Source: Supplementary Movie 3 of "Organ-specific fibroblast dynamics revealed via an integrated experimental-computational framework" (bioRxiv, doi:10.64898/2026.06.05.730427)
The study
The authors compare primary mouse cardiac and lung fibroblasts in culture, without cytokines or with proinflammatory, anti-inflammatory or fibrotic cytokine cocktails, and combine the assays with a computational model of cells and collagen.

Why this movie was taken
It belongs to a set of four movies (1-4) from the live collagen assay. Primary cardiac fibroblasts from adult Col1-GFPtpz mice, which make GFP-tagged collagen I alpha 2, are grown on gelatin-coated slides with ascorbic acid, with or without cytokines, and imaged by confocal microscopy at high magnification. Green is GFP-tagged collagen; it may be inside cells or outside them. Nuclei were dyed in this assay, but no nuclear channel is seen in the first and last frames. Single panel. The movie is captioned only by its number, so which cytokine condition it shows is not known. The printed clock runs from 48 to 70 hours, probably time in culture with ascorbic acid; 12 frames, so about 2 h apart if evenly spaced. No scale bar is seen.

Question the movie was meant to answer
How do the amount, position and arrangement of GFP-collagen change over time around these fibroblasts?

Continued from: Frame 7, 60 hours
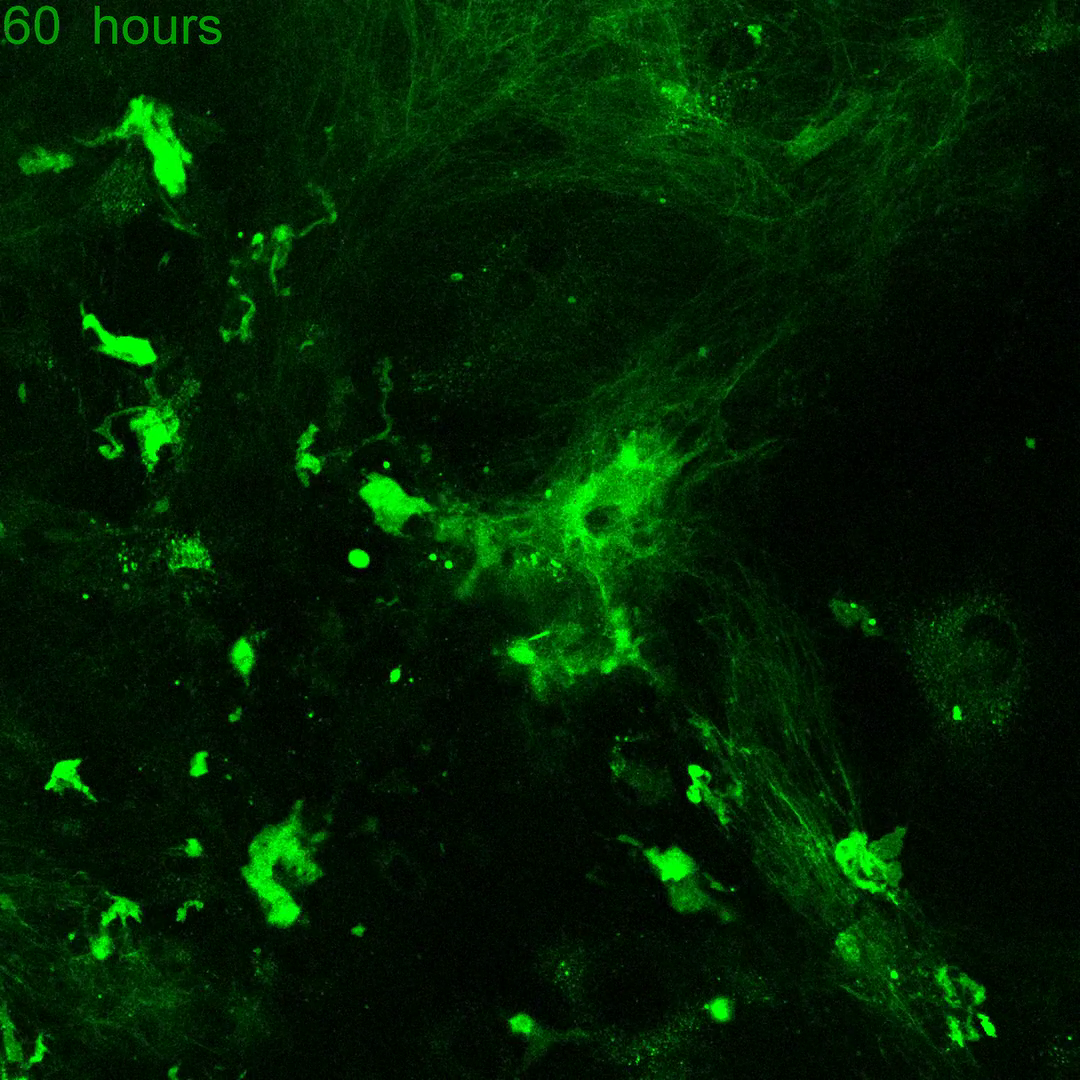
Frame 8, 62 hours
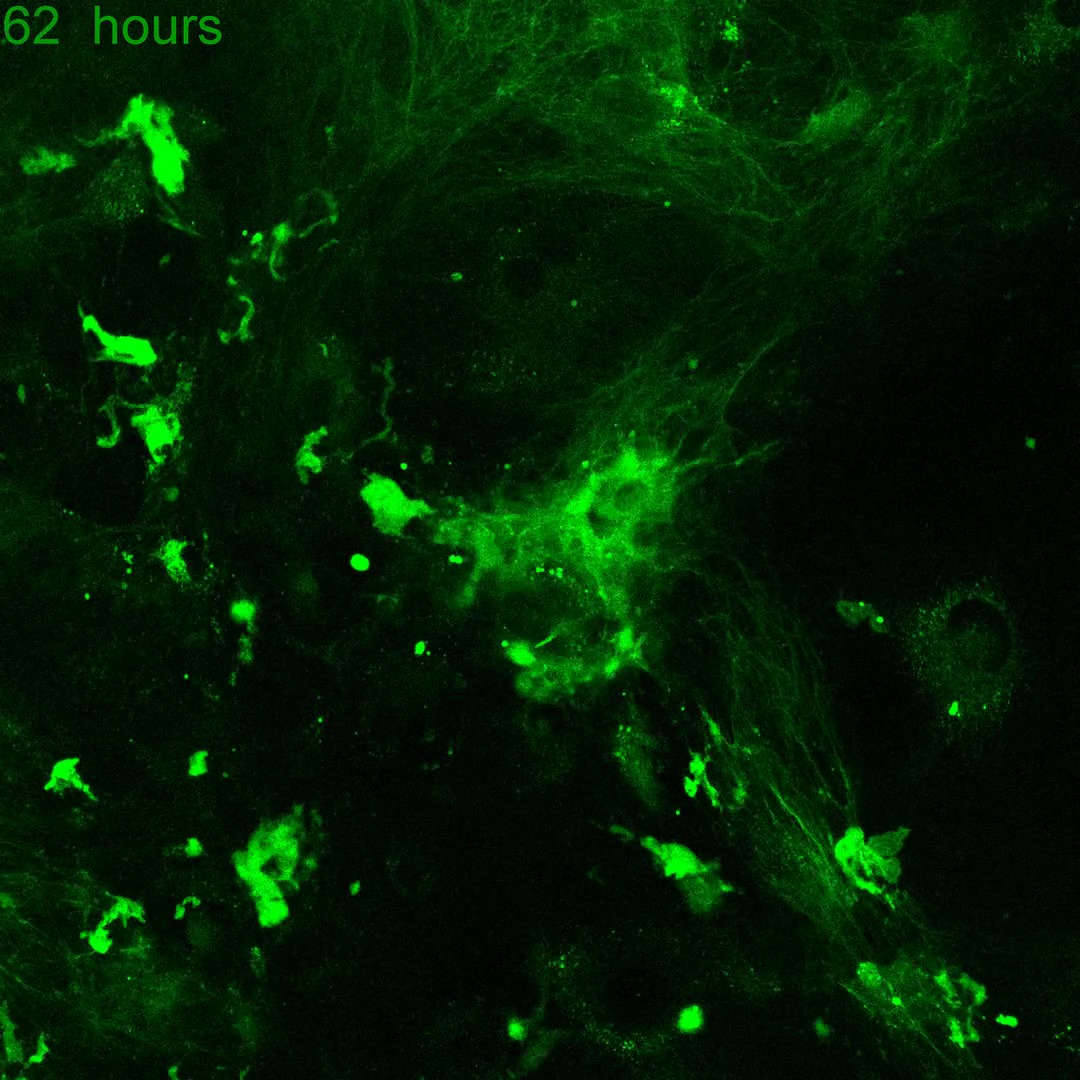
Collagen-laden bodies keep moving and changing shape, and one now seems to leave material behind. The left spindle is replaced by a rounder body about one body length further up, with a broken string of dimmer fragments below it. This fits a migrating cell shedding trailing collagen or membrane, or an aggregate being dragged and torn. The granular body above it has become more compact and borders a dark oval rimmed with puncta, possibly a nucleus, so it looks more like a cell than a disintegrating aggregate.

The lower-left crescent has nearly closed into a ring again, so it opens and closes reversibly, as in a motile cell or a soft aggregate under changing traction.

In the central cluster, diffuse signal rises by about a tenth and extends around several dark gaps, and the lower lobes form an arc below a dim oval area. Overlapping cells may have shifted or spread, or procollagen may be building up. At the lower end of the aligned strands, granular signal now fills the area beside the dense ribbons, perhaps a collagen-containing cell moving along the fibrils. The strands keep their course, without clear net gain.

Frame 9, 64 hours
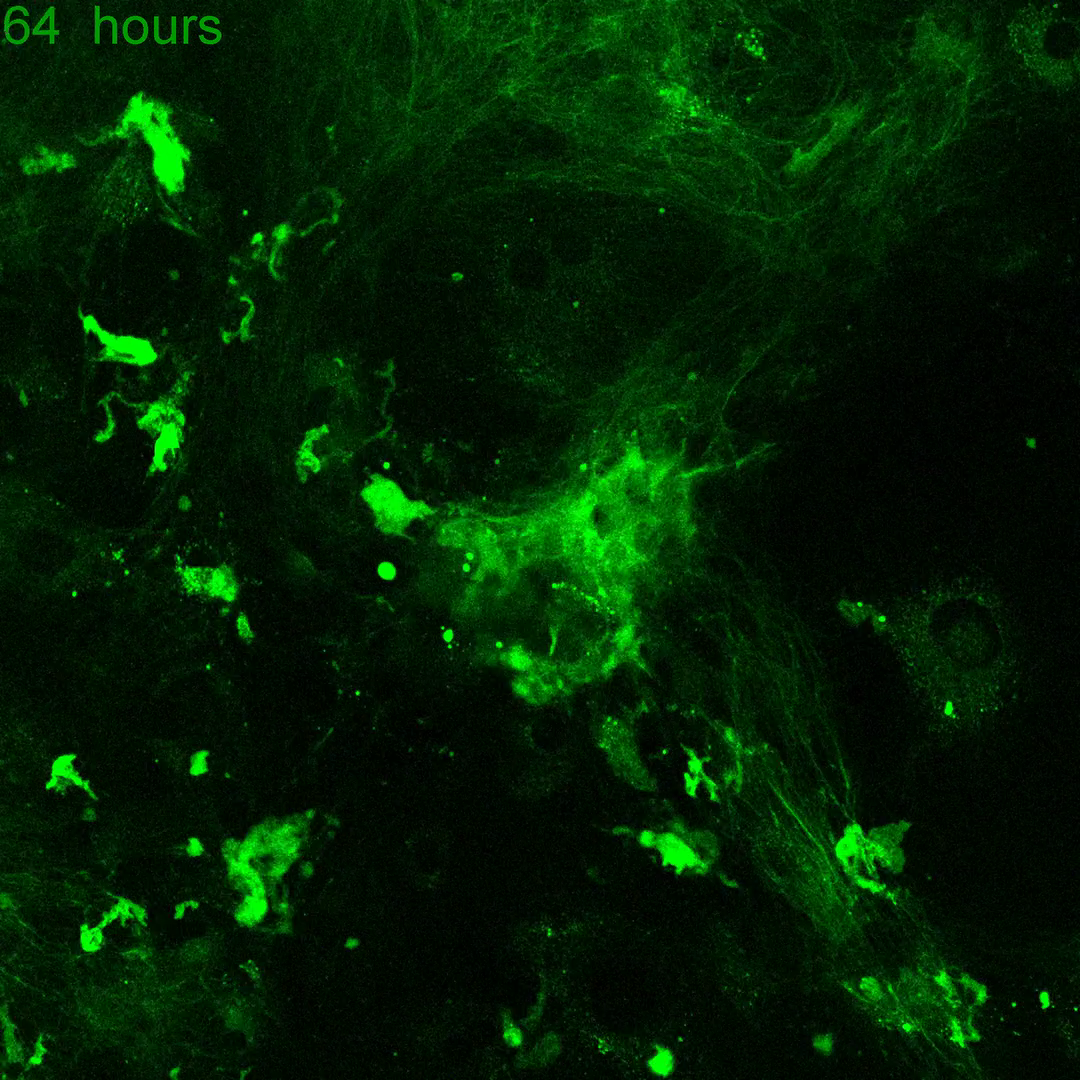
Collagen-laden bodies again meet and change shape over a fibril network that holds its course. On the left, the granular body appears to have moved toward the rounder one, leaving a single body with a grainy end and a dense end, as if the two joined or overlapped. Only one compact piece remains of the broken string beneath, so my earlier suggestion of shed material now looks weaker; a trailing process drawn in, or fragments picked up again, fits better. The lower-left ring opens and stretches up and to the right, another reversible change.

In the central cluster, diffuse signal spreads outward and strengthens by a further few per cent, and the large nuclear outline breaks into smaller dark gaps, consistent with overlapping procollagen-filled cells spreading or shifting. Several dim cells elsewhere show clearer nuclear outlines together, so a focus shift may contribute, and this is not firm evidence of increased synthesis. The upper-right cell narrows and lengthens along nearby fibrils, supporting contact guidance. Fibrils in the patch of network it crossed earlier are again slightly brighter, while the lower aligned strands are not, so deposition is probably local.

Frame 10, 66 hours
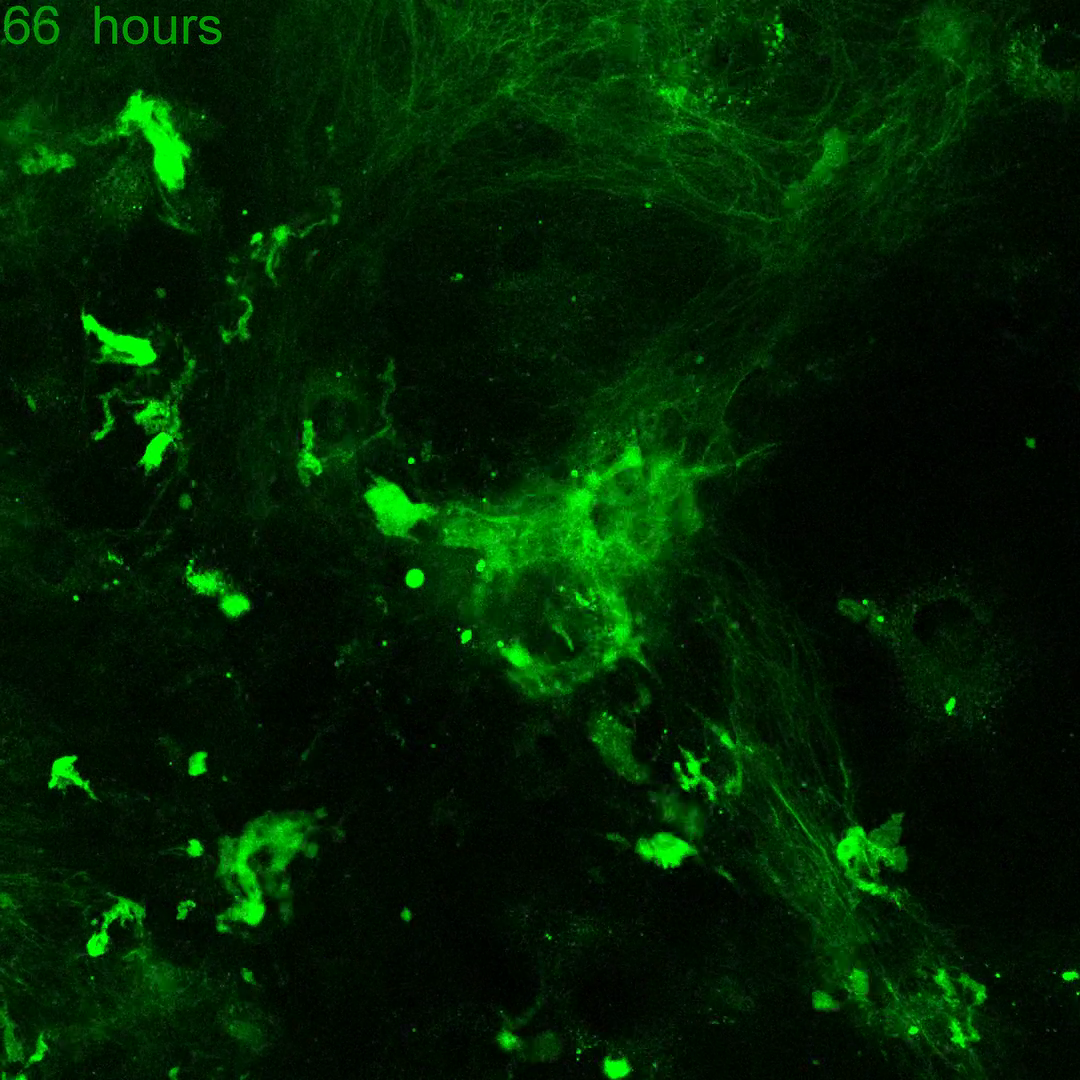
Fibroblasts in the central cluster seem to be rearranging around a low-collagen area. The lower lobes now form a thinner, more complete ring around the dim oval, which looks wider than the nuclear outlines elsewhere, so it is more likely a gap or an overlapping GFP-poor cell than one nucleus. The short strand inside has tilted and the row of puncta beside it has bunched up, consistent with local traction or vesicle movement.

On the left, the joined body has parted into a grainy piece and a rounder dense one, which now lies close to where the compact fragment was and may have absorbed it. The joining was therefore not lasting. The lower-left ring stays stretched, with a clearer opening.

The upper-right cell has become shorter and thicker, with a dim tail, and has started back toward the cluster, so both its elongation along the fibrils and its outward movement were reversible. The cell at far right has a fainter, shifted nuclear outline, from movement or focus. The fibrils keep their course, and those in the upper patch that cell crossed earlier continue to brighten, which supports slow local deposition; the lower aligned strands do not gain.

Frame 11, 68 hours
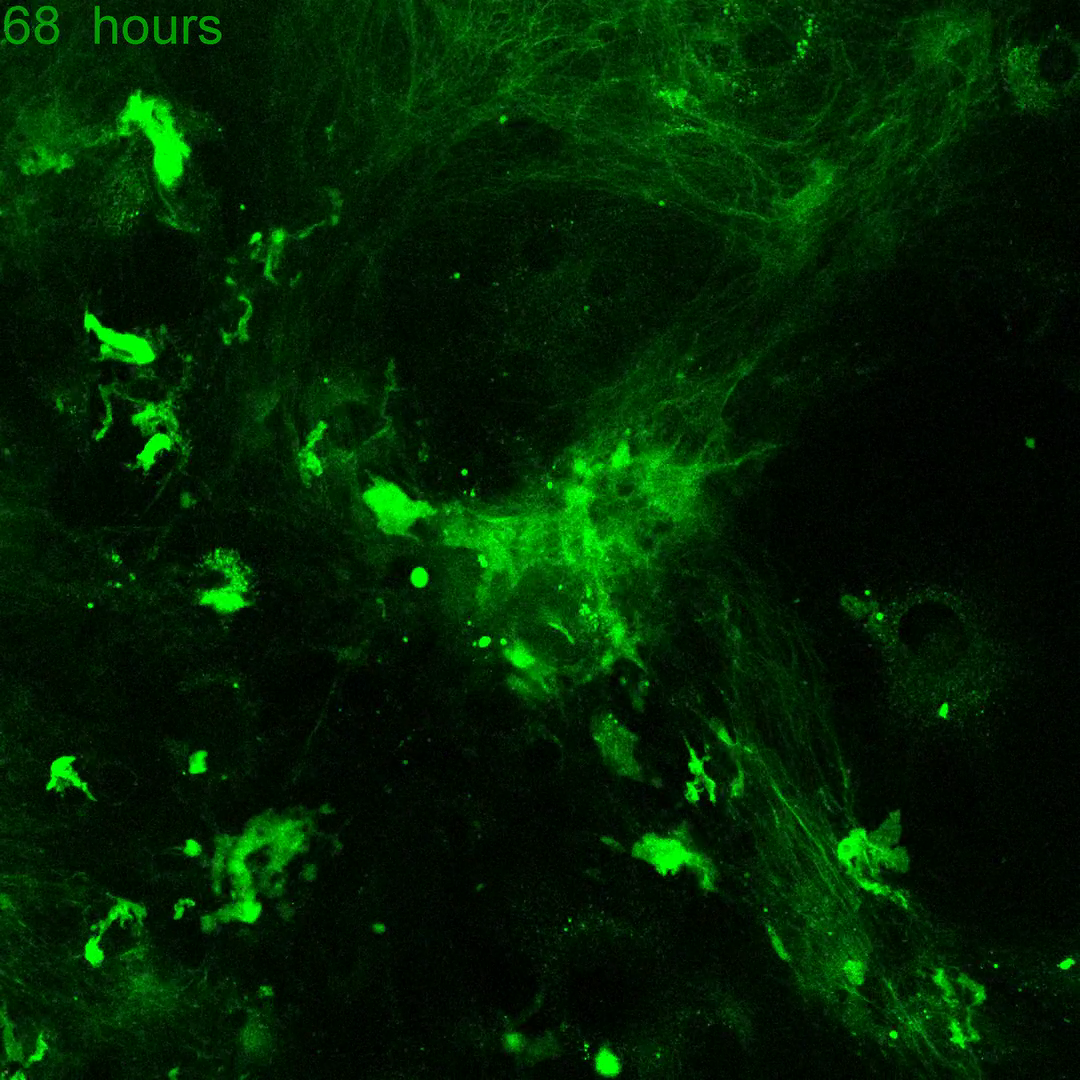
Collagen signal rises in several places at once over a fibril network that holds its course. It strengthens at the lower end of the aligned strands, in the diffuse area beside the upper-left clump and next to the thin ribbon left of the cluster, where a nuclear outline shows. Procollagen building up, cells moving in or a focus shift toward cell bodies could each explain this; empty areas do not brighten. Fibrils between the upper-right cell and the cluster also brighten, probably by deposition, though focus could contribute. The upper-right cell itself loses its compact outline and spreads among the fibrils, slightly nearer the cluster.

On the left, the grainy and dense pieces have come back together, with the grains arched over a dark gap above the dense base. That layout resembles vesicles around a nucleus, so it favours a motile cell carrying internalised collagen over a passive aggregate, though cell identity and uptake itself are not shown.

In the central cluster, the lower ring has broken open along its base. It was therefore probably a transient arrangement of cell margins or movable collagen rather than a stable matrix boundary. The short strand inside persists but tilts further, as a loose fibre under local traction would.

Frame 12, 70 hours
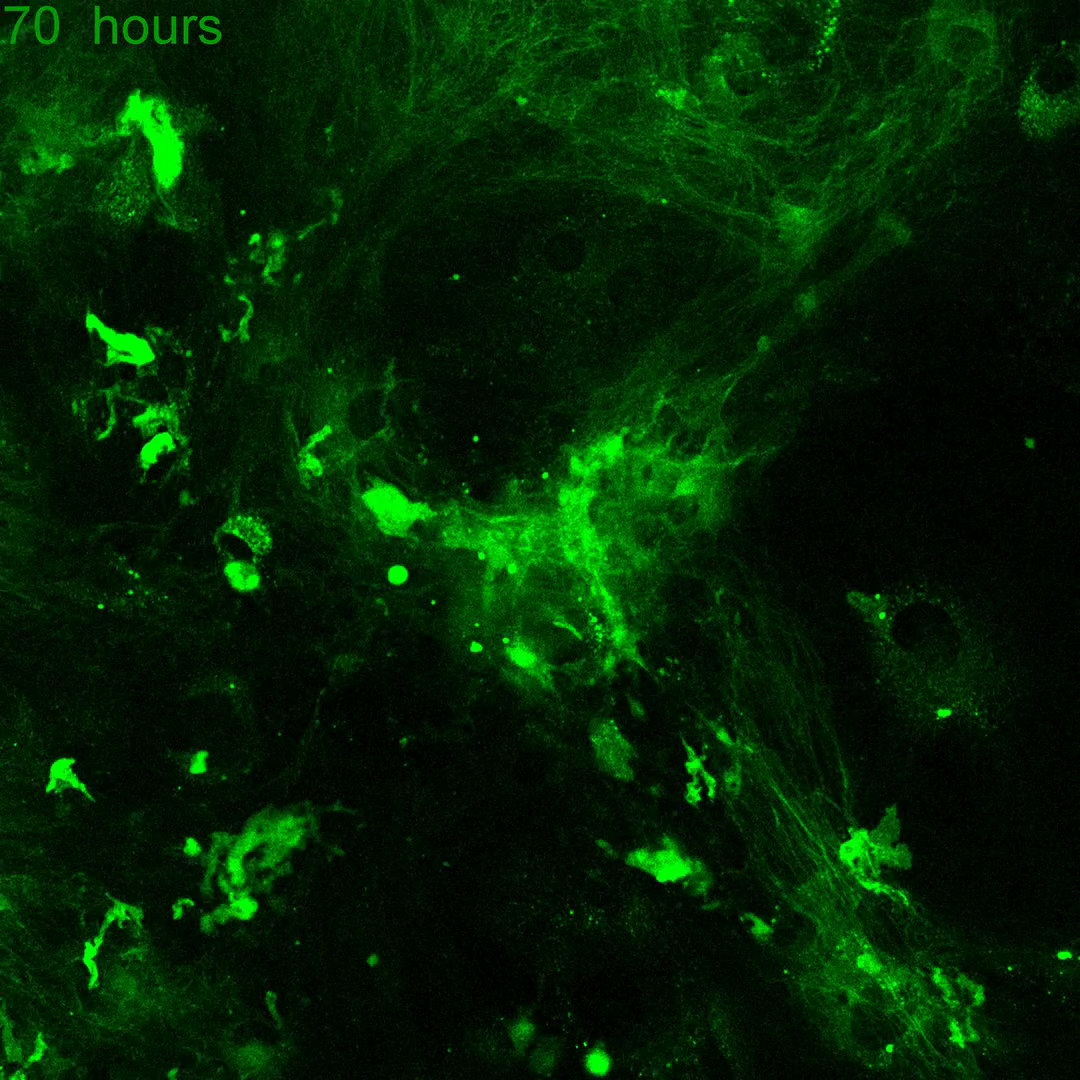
The late rise in collagen signal continues. At the lower end of the aligned strands, bright diffuse signal with fine strands now surrounds a dark oval, probably the nucleus of a collagen-filled cell spread there, and the upper-left area brightens further. Fibrils between the upper-right cell and the cluster also strengthen again, which favours deposition, though focus may contribute.

The motile body on the left now looks more like a living cell: its grainy cap arches over a sharp, dark oval edged by a thin rim, and the whole unit has shifted up and right together. The oval could be a nucleus or a large vacuole. The dense base has rounded into a lobed body, perhaps engulfed collagen or a collagen-rich cell fragment, though uptake is not shown.

In the central cluster, signal dims by only a few per cent on the right and rises as little in a band that narrows downward into a straight strand, as cells retracting or pulling matrix together could do. In the collagen-poor area above, one of a pair of faint nuclear outlines seen there since about 52 hours is now sharp, so GFP-poor cells, or one binucleate cell, probably occupy it.

The lower aligned fibrils keep their course without gaining signal. Over the whole movie, collagen-laden bodies are repeatedly rearranged around an anchored network that gains fibrils only locally, in its upper part.

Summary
Cardiac fibroblasts make procollagen in the ER, secrete it and assemble it into fibrils, while also pulling on and clearing collagen. GFP-collagen I α2 marks all these pools. At 48 hours, several cells already hold strong perinuclear signal, some are dim and granular, and a fine fibril network is present. The aligned strands below the central cluster keep their course through 70 hours, so they are probably anchored matrix.

Fibril gain is local and gradual. In the upper network it is clearest in the patch a collagen-filled cell crossed at about 56 hours, where brightness rises by nearly half from 50 to 66 hours; fibrils running toward the central cluster strengthen only at 68–70 hours. The far upper-right fibrils show no lasting gain. Diffuse signal also climbs in the central cluster, mainly from 60 hours, and in several other cell areas from about 64–66 hours. Cell-free areas dim meanwhile, so the rise is not general, though focus may contribute.

Some dense clumps barely move, while others change within two hours. The lower-left body appears by 50 hours, opens, closes and stretches, and drifts steadily to the left; the left pieces join and part from 52 to 68 hours. The upper-right cell travels outward to about 62 hours, lies along fibrils at 60–64, then returns toward the cluster and spreads.

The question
This movie answers it partly. Position and arrangement are clearest: the aligned strands persist from 48 to 70 hours, while dense bodies and perinuclear collagen are rearranged between most frames. Amount is less certain. Parts of the upper network gain fibrils, but the lower aligned strands lose some brightness, about as expected from the dimming of empty areas. Of the companion movies, one also gains fibrillar signal over the same hours and two dim, so imaging does not by itself produce the gain. Intracellular and extracellular collagen cannot be separated securely, saturated clumps hide changes in amount, and the unknown cytokine condition prevents any treatment conclusion.

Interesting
1. Dense collagen is lost selectively. The clump with a hooked ribbon at the left and the ribbons at the lower end of the strands each lose about a third of their signal, and the left one becomes granular. The kinked upper-left ribbon breaks by 60 hours yet keeps nearly all its signal, so breakage alone is not loss. Bleaching may contribute, because saturated neighbours cannot rule it out. Local proteolysis or uptake could explain the rest; confidence is low to moderate. Test with MMP or cathepsin inhibitors, unsaturated z-stacks and a cleaved-collagen probe.

2. Grains border a dark oval in the motile left body at 62–64 hours and again at 68–70. The repetition favours a cell carrying internalised collagen; macrophages and fibroblasts both take up collagen through mannose-receptor-family proteins (PMC4635314). Confidence is low to moderate. Test with membrane and nuclear dyes, a lysosome marker, CD45 or F4/80, and labelled-collagen uptake.

3. Upper fibrils curve around a large, collagen-poor area holding two nuclear outlines from about 52 to 70 hours, which drift right and move apart. Low-producing cells, or one binucleate cell, may exclude, clear or simply border the matrix. The pattern is clear but its cause is uncertain. Test with membrane and fibroblast markers, Col1a2 RNA, extracellular collagen staining and protease inhibition.

